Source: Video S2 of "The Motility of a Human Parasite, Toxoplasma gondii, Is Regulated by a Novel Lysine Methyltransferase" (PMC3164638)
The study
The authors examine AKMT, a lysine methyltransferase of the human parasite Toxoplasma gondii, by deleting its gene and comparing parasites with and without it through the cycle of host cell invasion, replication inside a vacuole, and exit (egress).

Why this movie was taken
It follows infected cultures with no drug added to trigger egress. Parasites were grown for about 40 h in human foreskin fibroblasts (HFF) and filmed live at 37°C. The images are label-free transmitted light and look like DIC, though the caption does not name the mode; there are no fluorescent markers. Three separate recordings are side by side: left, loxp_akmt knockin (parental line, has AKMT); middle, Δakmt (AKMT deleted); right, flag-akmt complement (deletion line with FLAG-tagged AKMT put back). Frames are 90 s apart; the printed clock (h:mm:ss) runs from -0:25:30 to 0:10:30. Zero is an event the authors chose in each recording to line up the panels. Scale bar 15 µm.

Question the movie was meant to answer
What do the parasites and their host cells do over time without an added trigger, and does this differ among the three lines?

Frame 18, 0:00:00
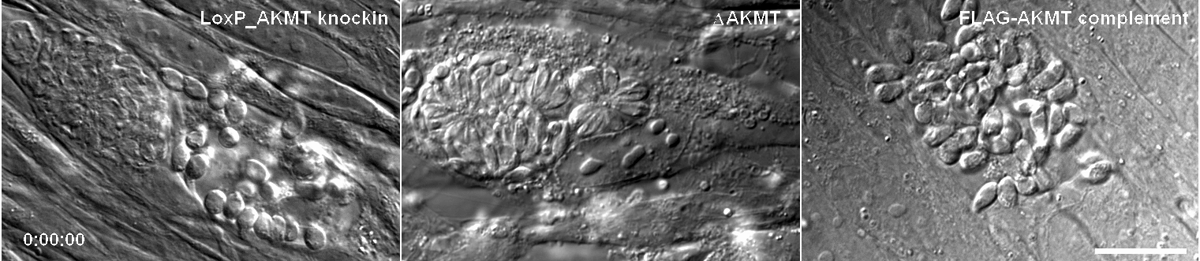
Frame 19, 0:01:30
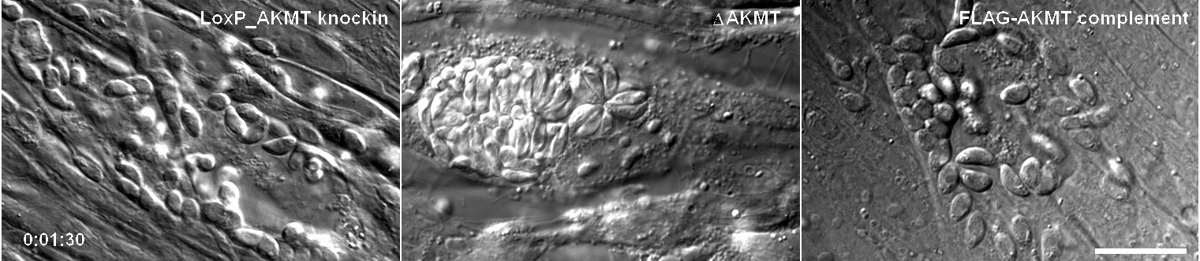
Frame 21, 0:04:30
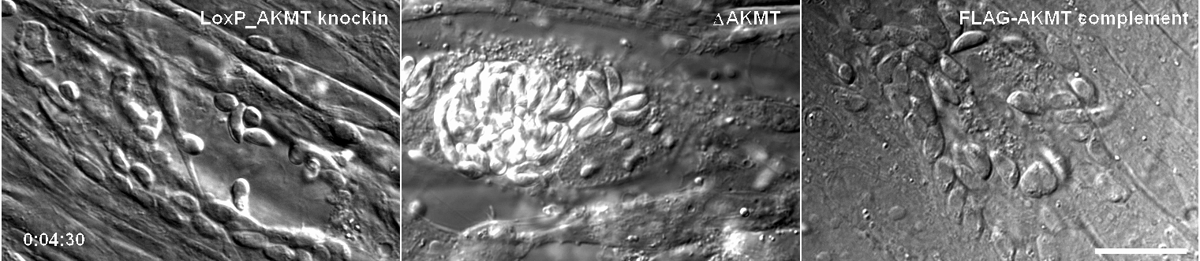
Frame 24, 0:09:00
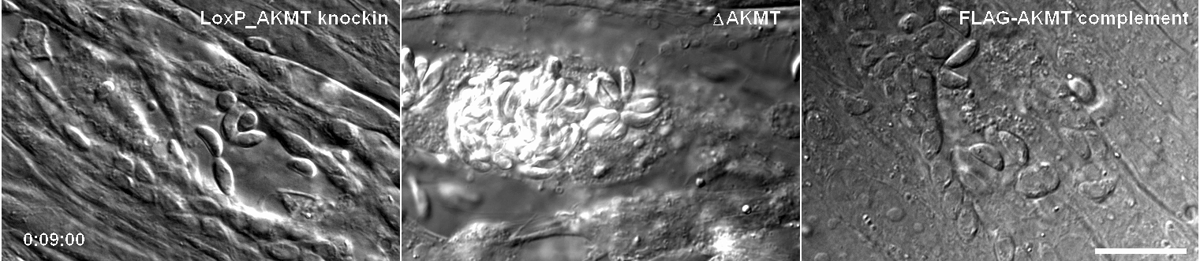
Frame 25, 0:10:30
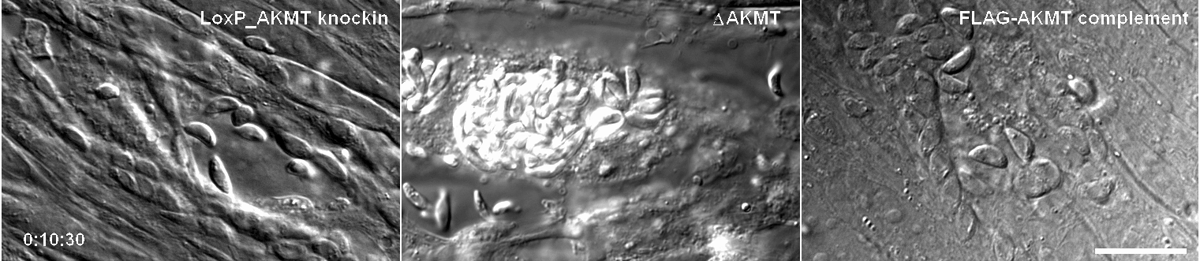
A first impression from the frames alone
Trapped Δakmt parasites change from radial order to lying along a smooth rounded rim, as if moving inside a surviving envelope. Seen: the larger mass still has fan-like, outward-pointing order after host failure (frames 18-20). It loses that order from frame 21. By frames 23-25 its outline is smoother and rounder, and long curved parasite profiles lie along the rim. A passive heap in a dissolved vacuole would be expected to loosen outward, but this one becomes compact and tangentially arranged. Inference: some boundary, such as vacuole membrane, a host cytoskeletal cage or residual-body network, may survive host failure. The mutants may then have weak motility that turns them against it without getting out. The defect could therefore include failure to breach a barrier as well as failure to start moving. Passive shrinkage or a focal shift to another level of the mass could look similar.

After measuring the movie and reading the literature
One stranded mutant parasite cluster shrinks and shifts
In one recording, a large cluster of Toxoplasma lacking AKMT stays put after its host cell fails, shrinks by about a quarter and keeps rearranging inside, but it does not become rounder or more rim-aligned over the frames claimed, so parasites pushing against a surviving wall are not shown.

Parasites lacking AKMT do not scatter when their host cell fails. The first reader proposed that the larger cluster then rounds up and its parasites turn along the rim, as if pushing against a surviving envelope. The decisive tests, a membrane marker, z-stacks and a motility-blocked control, are not available, and only one large cluster was recorded.

The geometric claim fails over the frames given. The left rim index is -0.36 at frame 21 and -0.30 at frame 25; the lower rim is -0.34 and -0.32. Parasites already lie along the rim at frame 18. The rim was less tangential before failure, so a change at failure is possible, but image contrast jumps at the same moment. The outline does not become rounder, and one parasite protrudes at the top late on. The index separates radial from tangential patterns on synthetic images.

The loss of inner radial order is less certain than it looks. By eye it goes between frames 18 and 20. Measured in the left half, however, the high value occurs in frame 18 alone, and earlier frames are as low as later ones. A change of depth or contrast could contribute; saturation reaches 32% of the mass.

Two things are well supported in this one cluster. It shrinks from about 404 to 317 square micrometres over frames 19-25, a ratio of 0.78, while the small rosette beside it falls only to 0.935 and the host to about 0.94. It also keeps changing inside: 90-second patch correlation is about 0.5, against 0.83-0.91 in the small rosette.

The simplest account, inferred, is passive packing as the leaky vacuole and host remnant lose volume. In the drug-triggered movie, mutant clusters also pack together over minutes, while only 2 of 1,344 one-second patch pairs move noticeably. Against this, host shrinkage alone is too small, and rearrangement does not fade. Weak movement or a porous envelope is not excluded.

The paper reports the main fact: mutants stay largely immotile after permeabilisation and groups remain attached as rosettes. Most drug-treated mutant vacuoles admit antibody. Entrapment in spherical structures is known for PLP1 mutants, which fail to permeabilise the membrane, and loss of a related methyltransferase lets the vacuole rupture without starting motility. What is left as new is small: one large cluster compacts and rearranges while one small neighbour holds its pattern.

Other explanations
1. Depth or display change explains most of the apparent loss of order (about 20%). For: the inner index is high only in fr18; contrast jumps at fr18; saturation rises to 32% in a thick mass. Against: the host blob is stable over fr19-25 and the clipped rosette still correlates better than the mass.

2. Weak or sporadic mutant movement (about 15%). For: low correlation persists to the last frame; one parasite protrudes at the top in fr24-25; Figure 6B shows a rare mutant trail. Against: 2 of 1,344 patch pairs move in Video S1. Frames 90 s apart cannot follow individuals here.

3. Surviving envelope with parasites pressing along it, the first reader's idea (about 5%). For: the mass stays compact; the rim index is more tangential from failure onward than before. Against: no gain from fr21, no rounding, a protruding parasite, no separate membrane line identified; about 90% of drug-treated mutant vacuoles admit antibody. A porous envelope could still confine, so this is not excluded.

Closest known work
PMC3164638 (source, opened) is nearest. Same: mutants stay together after permeabilisation, rosettes persist. Left as new: compaction and internal rearrangement of one large cluster while a small neighbour holds its pattern.

PMC6294395 (PLP1 loop mutants, opened, passages): entrapment in spherical structures that may be unruptured vacuoles. Nearest to the envelope idea; differs because those mutants fail to permeabilise the vacuole membrane.

PMC13518913 (PCKMT, opened, passages): vacuole ruptures but motility does not start. Similar block, different methyltransferase.

PMC5375643 (parasite actin network, opened, passages): ionophore collapses the network linking parasites before egress, a possible cause of lost order. Not AKMT.

PMC6372287 (formins, opened, passages): AKMT needed for F-actin flux; FRM3 loss prevents rosettes. Cluster behaviour after lysis not found.

PMC3954763 (motor mutants, opened, passages): egress blocked; cluster geometry not found.

PMC7522308 (perforin review, opened, passages): background.

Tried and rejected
Threshold outlines (merged the neighbouring rosette). Host shrinkage as the whole account of compaction (0.94 against 0.78). Tangential gain from fr21 (flat; index tested on synthetic images). My earlier firm claim that the left half lost radial order: pre-failure frames show the high value in fr18 only. Global defocus over fr19-25. Saturation as sole cause of low correlation. A visible membrane (not identified).

